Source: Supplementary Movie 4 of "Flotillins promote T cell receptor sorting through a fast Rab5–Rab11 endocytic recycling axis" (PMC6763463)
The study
The authors film living Jurkat T cells (a human T cell line), activated on glass coated with anti-CD3ε and anti-CD28 antibodies, and test what the membrane-organising proteins flotillin-1 and -2 do in returning internalised T cell receptor to the surface.

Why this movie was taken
It belongs to the experiments that look at vesicles fusing with the plasma membrane. The file description says the cells lack both flotillins (FlotKO). TIRF microscopy shows only fluorescence close to the glass. Left panel: GFP-Rab11a (white), a marker of recycling endosomes, imaged every 33 ms. Right panel: another cell with TCRζ-GFP (cyan), a receptor subunit, and mCherry-Rab11a (magenta), imaged every 200 ms. Playback is 30 frames per second; no clock or scale bar is visible in the frames supplied. Arrows mark events the authors scored as fusion. On screen, right-panel yellow means with Rab11a and red without; the written description says the reverse, so the colour code is unsure.

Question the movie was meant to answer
Do Rab11a vesicles fuse with the plasma membrane in cells without flotillins, and do fusing TCRζ vesicles carry Rab11a?

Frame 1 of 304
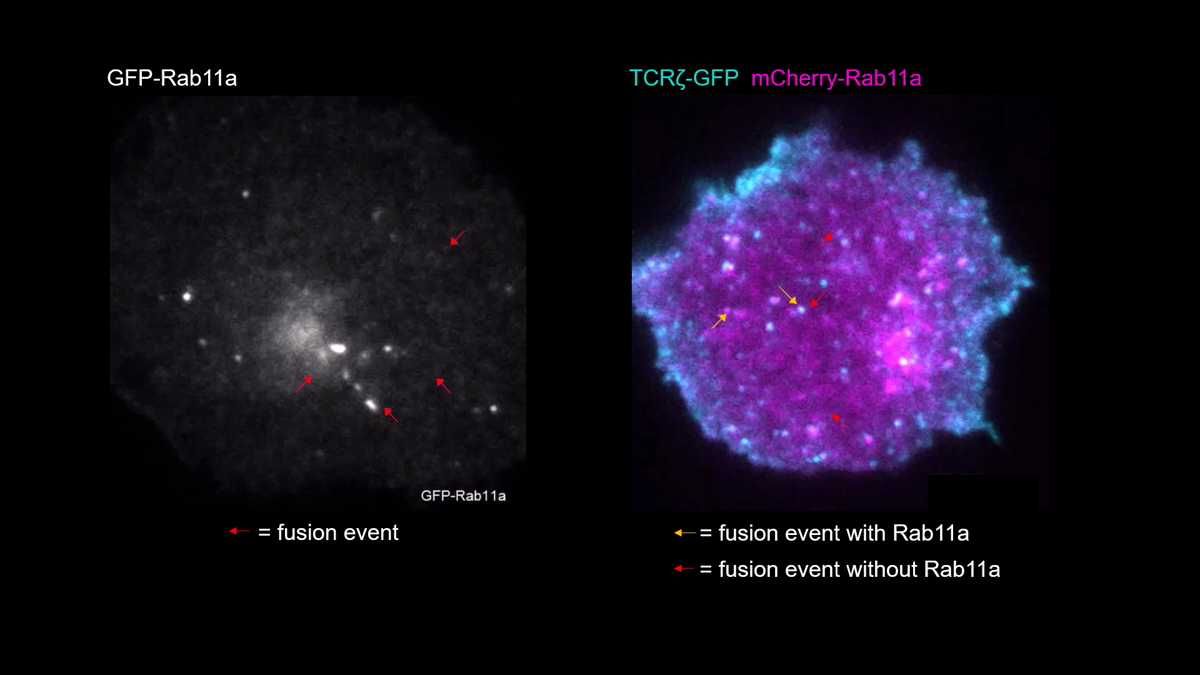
Two flotillin-lacking Jurkat cells have spread on glass that mimics an antigen-presenting surface, and their recycling endosomes lie close enough to the contact membrane to be seen in TIRF. In T cells generally, engaged receptor is internalised and sorted, and part of it returns in vesicles. Rab11a, a lipid-anchored GTPase, recruits motors and tethers to these carriers, and SNAREs then drive fusion. The experiment asks whether that last step still works without flotillins, and whether the fusing TCRζ carriers bear Rab11a. Fusion should appear as a punctum that brightens and then spreads into the membrane, whereas a vesicle moving away from the glass would simply fade.

In the first cell, Rab11a forms a hazy pool, probably the pericentriolar recycling compartment lying slightly deeper, with a row of vesicles leading away from it, perhaps along a microtubule. In the second, Rab11a concentrates off-centre over a diffuse, probably partly cytosolic background. TCRζ enriches the ruffled, protruding edge and also marks interior puncta, some carrying Rab11a and others showing little of it. Both cells therefore still place Rab11a carriers near the surface without flotillins. Arrows already mark the scored sites, but one frame cannot show fusion, and overlap alone does not prove shared vesicles.

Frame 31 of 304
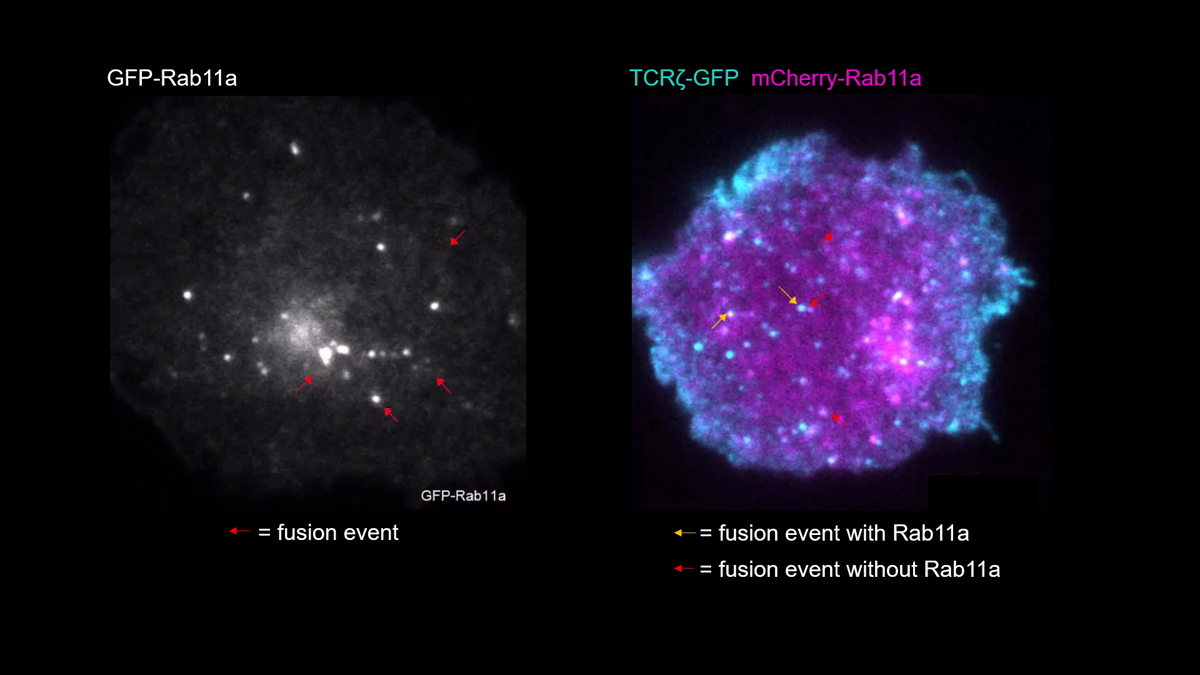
Recycling carriers in both flotillin-lacking cells keep arriving at the contact membrane. In the first cell, over about a second, Rab11a vesicles come into view at several peripheral sites, and bright carriers gather beside the pericentriolar pool. The diagonal row thins, while another row leads outward from the pool. Such rapid redistribution probably reflects microtubule motors, though a vesicle rising toward the glass would also appear suddenly.

The second cell, sampled over about 6 s, shows different behaviour. A central TCRζ punctum with only modest Rab11a stays put throughout, as expected of a tethered or docked vesicle; a Rab11a-bearing body passes beside it early on without dislodging it. A carrier bearing both TCRζ and Rab11a appears at the marked site farther out and persists, while a TCRζ punctum near the lower site is gone soon after it is seen. That loss could be fusion or departure, since no spread of receptor is resolved. Delivery and apparent docking therefore persist without flotillins; fusion is not yet demonstrated here.

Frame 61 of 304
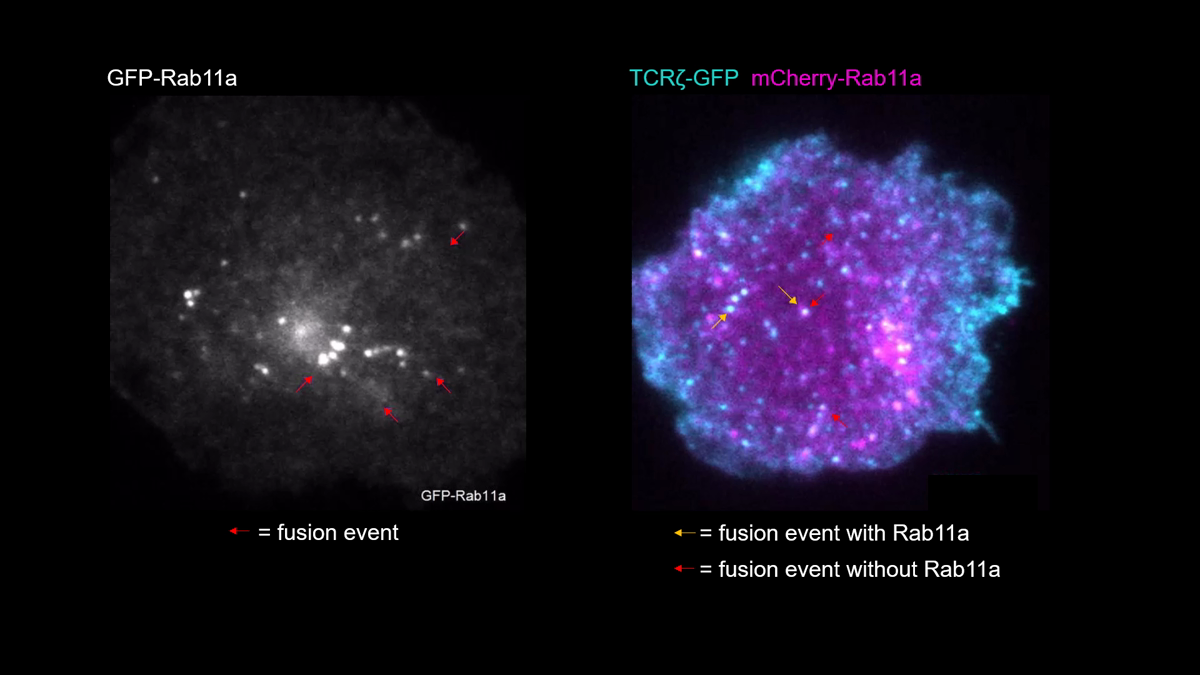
Both flotillin-lacking cells now fuse carriers with the contact membrane. In the first, the Rab11a vesicle at the lowest marked site, immobile for most of a second, flares and then gives way within about 0.3 s to a haze that widens around the same spot as its centre dims. A departing vesicle would fade without such a cloud. Rab11a, anchored by its prenyl lipids, is probably diffusing in the plasma membrane and perhaps partly being released to cytosol.

In the second cell, the long-docked central vesicle, rich in TCRζ with only modest Rab11a, also fuses. About 1.5 s into the interval its receptor signal begins to broaden, then the punctum collapses within one or two acquisitions into a TCRζ haze that spreads and thins over about a second. Receptor therefore reaches the surface here, and flotillins are not strictly required. Rab11a leaves no comparable cloud; there was little of it to see. A distinct carrier with TCRζ and much stronger Rab11a then appears just beside the emptied site and stays, as if docked. Farther out, a single carrier fades and is succeeded by a row of TCRζ-bearing puncta, possibly on a shared microtubule or a dividing tubule.

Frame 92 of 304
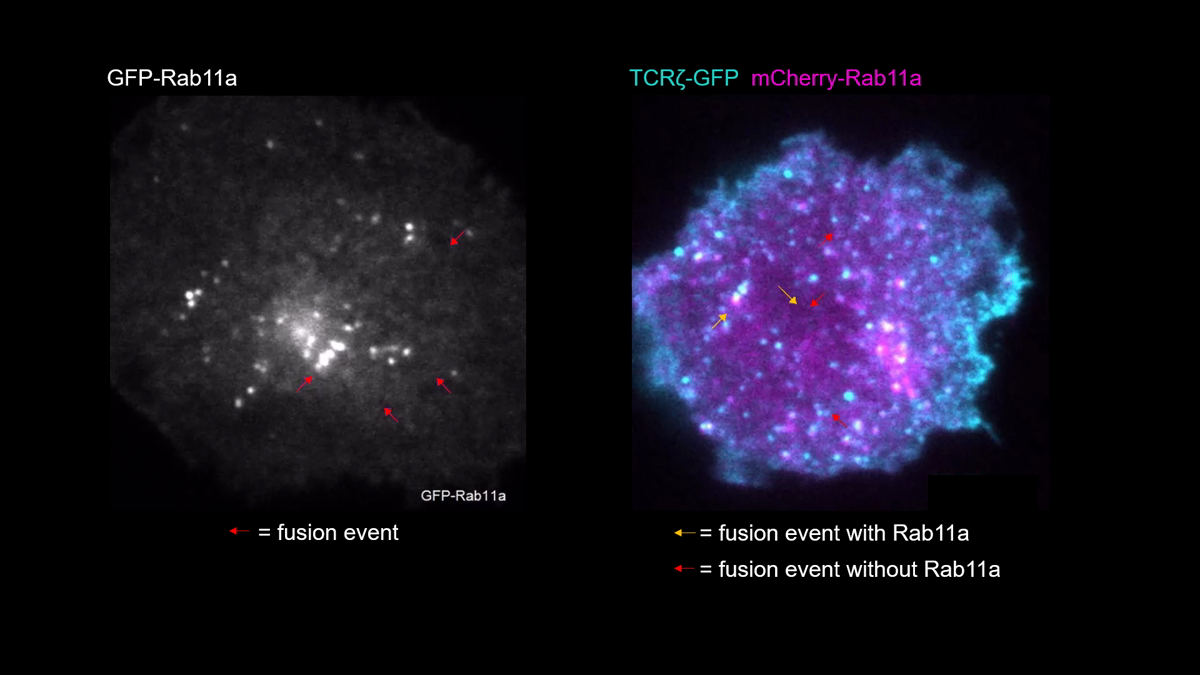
The second flotillin-lacking cell fuses several receptor carriers within a few seconds. The central vesicle, rich in both TCRζ and Rab11a, brightens in place and then bursts: TCRζ widens into a haze over about 0.6 s, while Rab11a fades where it was slightly later, and no punctum remains. Near the lower marked site, a second docked carrier with both markers flares in TCRζ, loses Rab11a within a few tenths of a second and releases its receptor as a spreading cloud. At the peripheral site, the lowest punctum of the row, with almost no detectable Rab11a, brightens and gives way to a streaked TCRζ haze, a probable fusion, although neighbouring puncta blur its outline; a Rab11a-rich carrier persists beside the others.

Receptor delivery with Rab11a is therefore clear without flotillins. The two Rab11a-rich events lie where red arrows point, so the written description (red with Rab11a) fits better than the on-screen key. Rab11a shows no broad cloud, perhaps because it leaves for the cytosol or spreads too thinly to see.

In the first cell, over about 1 s, the haze left by the earlier fusion fades, as expected if Rab11a disperses. A bright pair of carriers settles peripherally, and another appears to travel outward, so delivery continues.

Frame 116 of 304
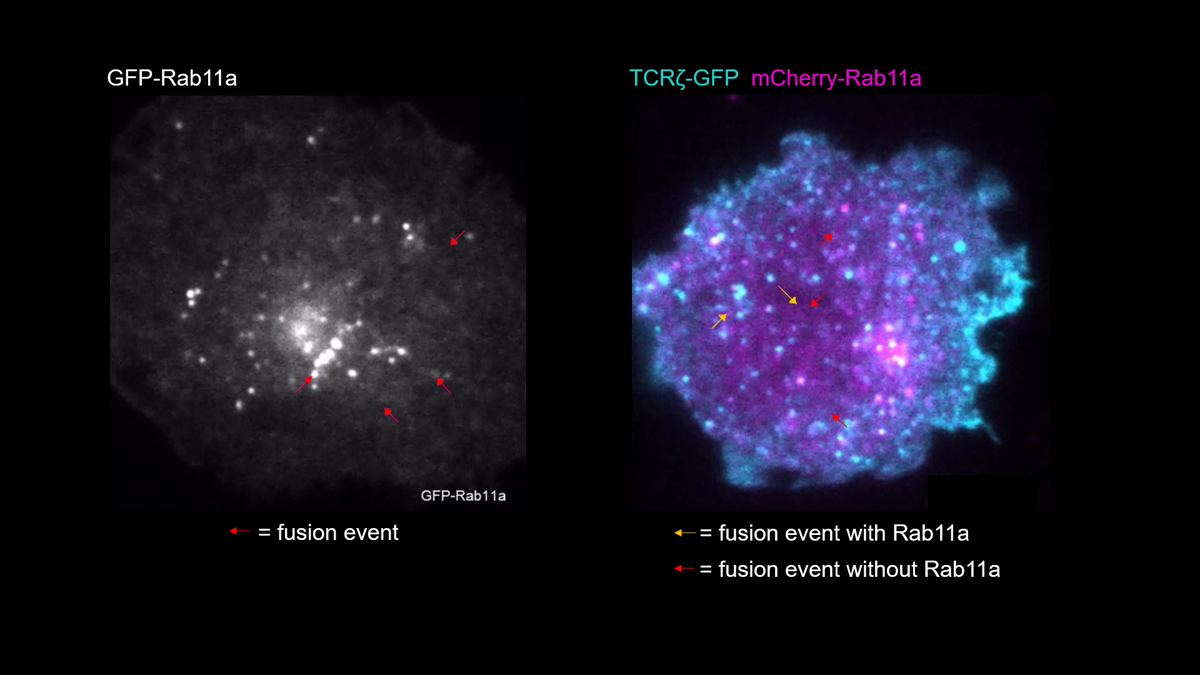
The second flotillin-lacking cell probably delivers receptor again, at an unmarked site toward the edge opposite its Rab11a pool. A docked carrier with both markers loses Rab11a first; about 0.2 s later TCRζ drops at its centre and widens into a haze that lingers for a few tenths of a second. Crowding by other puncta keeps this short of certain. In the peripheral TCRζ cluster, a Rab11a-rich spot fades over about 1.4 s while much of the TCRζ at the same place remains and no receptor haze forms, so Rab11a release or movement of an overlapping vesicle fits better than complete fusion. A bright TCRζ punctum near the lower site shows why loss alone is weak evidence: it disappears, a similar one appears close by about 2 s later, then that goes too. This may be one vesicle moving in and out of view. The Rab11a pool draws into a rounder mass as its tail disappears, probably through endosome movement or a change in depth.

In the first cell, over 0.8 s, carriers beside the pool line up and reach the nearby marked site, suggesting outward transport along a microtubule. Both members of the upper peripheral pair stay in place; one flickers dimmer without emptying, as a small change in depth would produce. Supply without flotillins continues.

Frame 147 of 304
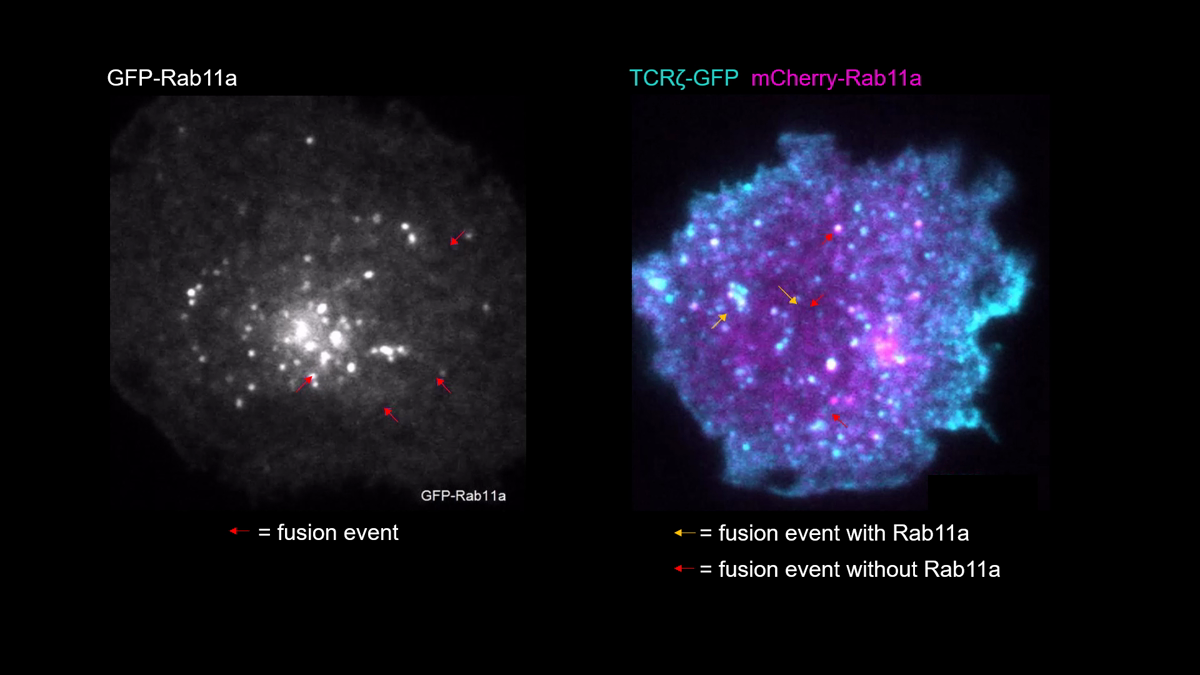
The second flotillin-lacking cell gives a further, fainter sign of receptor delivery. Beside the peripheral cluster, about 2 s into the interval, a diffuse TCRζ haze appears next to the marked site and largely clears within about a second, as expected if a vesicle emptied receptor into the membrane. Its source vesicle is not isolated, so fusion is possible rather than shown. The cluster then gains TCRζ puncta, suggesting continued arrival at this location.

Nearer the Rab11a pool, a carrier with both markers appears, brightens over about 3 s and stays put, consistent with docking or further approach to the membrane; it has not yet fused. At the upper marked site another carrier, rich in Rab11a and increasingly in TCRζ, drifts in and then stops, also as if docking. A Rab11a punctum with little TCRζ settles near the lower site.

In the first cell, over about 1 s, the carrier row disperses into a cluster around the pool, implying rapid, probably motor-driven rearrangement. Both vesicles of the upper peripheral pair are bright and still separate, so neither has fused by the end of the interval.

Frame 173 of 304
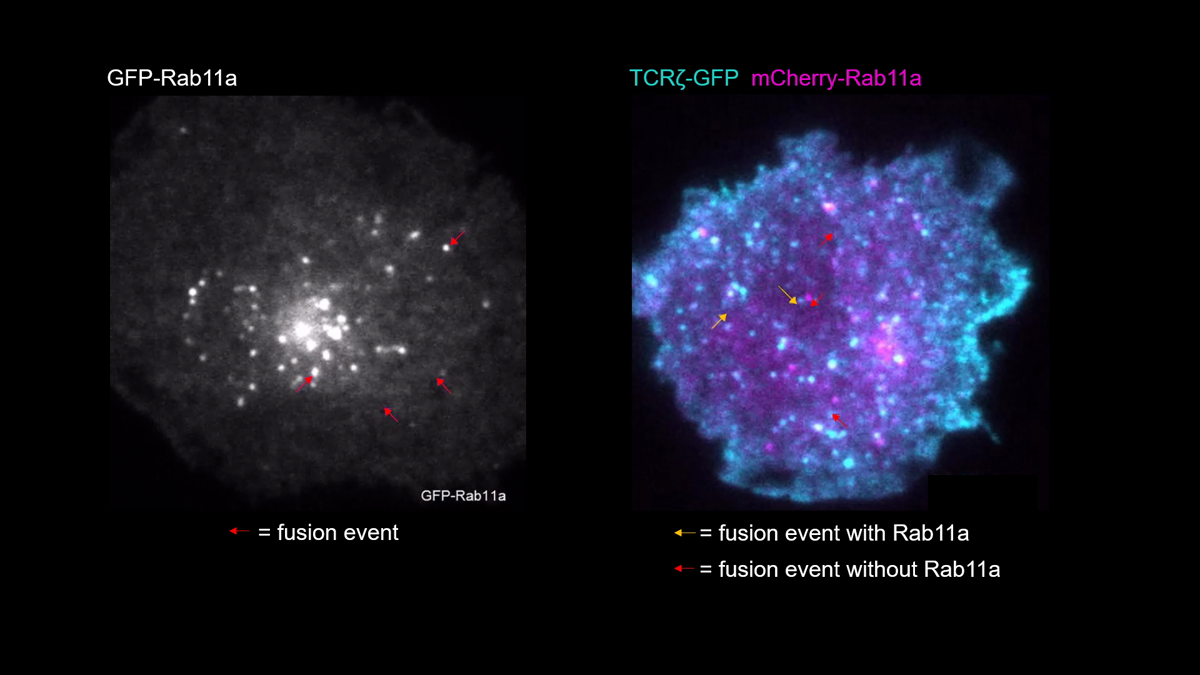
The second flotillin-lacking cell fuses two docked carriers holding both markers. At the upper marked site, a vesicle that had stayed still for about 6 s loses Rab11a within one acquisition while TCRζ is still bright and starting to broaden; about 0.2 s later receptor spreads into a haze that fades. An unmarked vesicle between the central and peripheral sites loses both signals together, and TCRζ widens around it as its centre empties. The prominent carrier near the Rab11a pool behaves differently: Rab11a declines over seconds, then the TCRζ halo suddenly broadens while a bright core remains and later shrinks. That suggests partial release with much receptor retained, although separation of overlapping vesicles could look similar. At the central site a dim TCRζ punctum stays in place.

In the first cell, over about 0.9 s, an isolated carrier far from the pool flares, nearly doubling in brightness, then collapses at once into a wide, fading cloud: a clear, though unmarked, Rab11a fusion. One of the upper pair probably fused just before, fading within about 0.1 s amid a faint surrounding rise, while its partner stays. A vesicle then appears abruptly at the upper marked site and holds still, as if arriving from deeper in the cell.

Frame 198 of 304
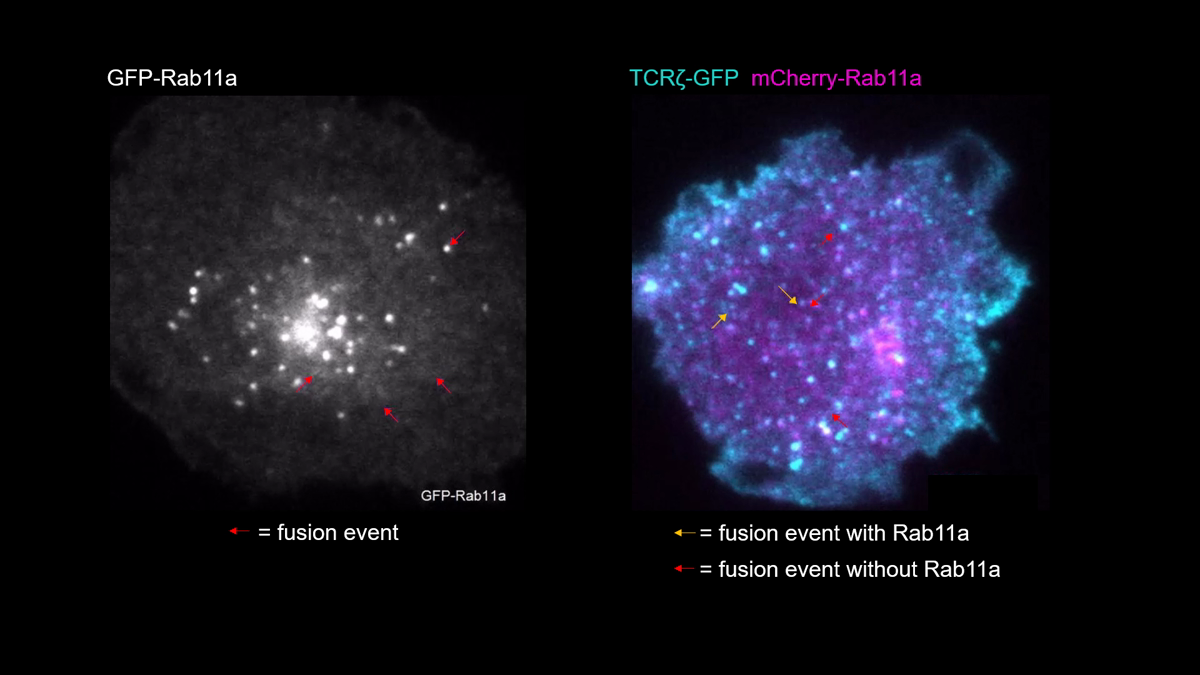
The first flotillin-lacking cell fuses a Rab11a carrier at the marked site beside its pericentriolar pool. A vesicle that had sat there, together with a smaller companion, turns within about 0.1 s into a diffuse cloud that fades over the next few tenths of a second, and the companion dissolves at the same time. The paired loss could mean that both emptied together, or that they were parts of one endosome. The vesicle at the upper marked site stays immobile and bright, consistent with docking. From the right-hand marked site a carrier emerges and moves steadily inward, as expected of transport along a microtubule toward the pool rather than fusion.

The second cell holds a large carrier rich in both TCRζ and Rab11a near the lower site for about 4 s. It brightens, elongates, then resolves into two adjoining puncta without spreading into the membrane, which fits an endosome dividing or two clustered vesicles separating. At the central site, a TCRζ punctum with little Rab11a flashes into view for one acquisition and is gone without haze, most likely a passing vesicle, while its weaker neighbour persists. The upper Rab11a-rich punctum fades after about 4 s without a receptor haze. TCRζ puncta also gather toward the nearby cell edge, so receptor carriers remain mobile.

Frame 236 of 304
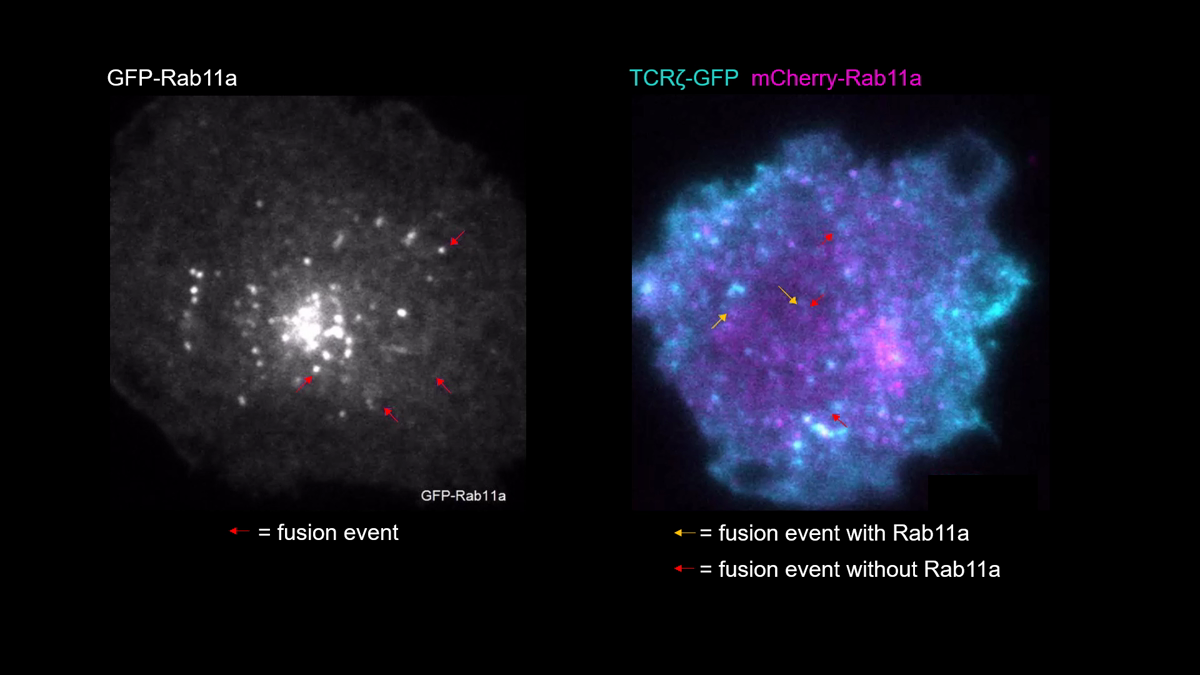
The first flotillin-lacking cell keeps delivering Rab11a carriers over about 1.3 s, without a clear new fusion. The vesicle at the upper marked site persists with only a slight shift, so it probably remains tethered or docked rather than fused. Its unmarked neighbour fades without a resolved cloud, which favours departure from the TIRF field, though fusion cannot be excluded. By the end, a bright carrier occupies the marked site beside the pericentriolar pool, while puncta crowd more tightly around that pool. Some outlying carriers look elongated, consistent with tubules or vesicles moving during exposure, and the peripheral group extends into a row, perhaps along a microtubule.

The second cell provides almost no further dynamics: after frame 201 its image is replaced by a blurred picture that stays essentially unchanged, probably a held projection. The abrupt loss of many small TCRζ and Rab11a puncta therefore should not be read as mass fusion, nor the bright cluster near the lower site as prolonged docking.

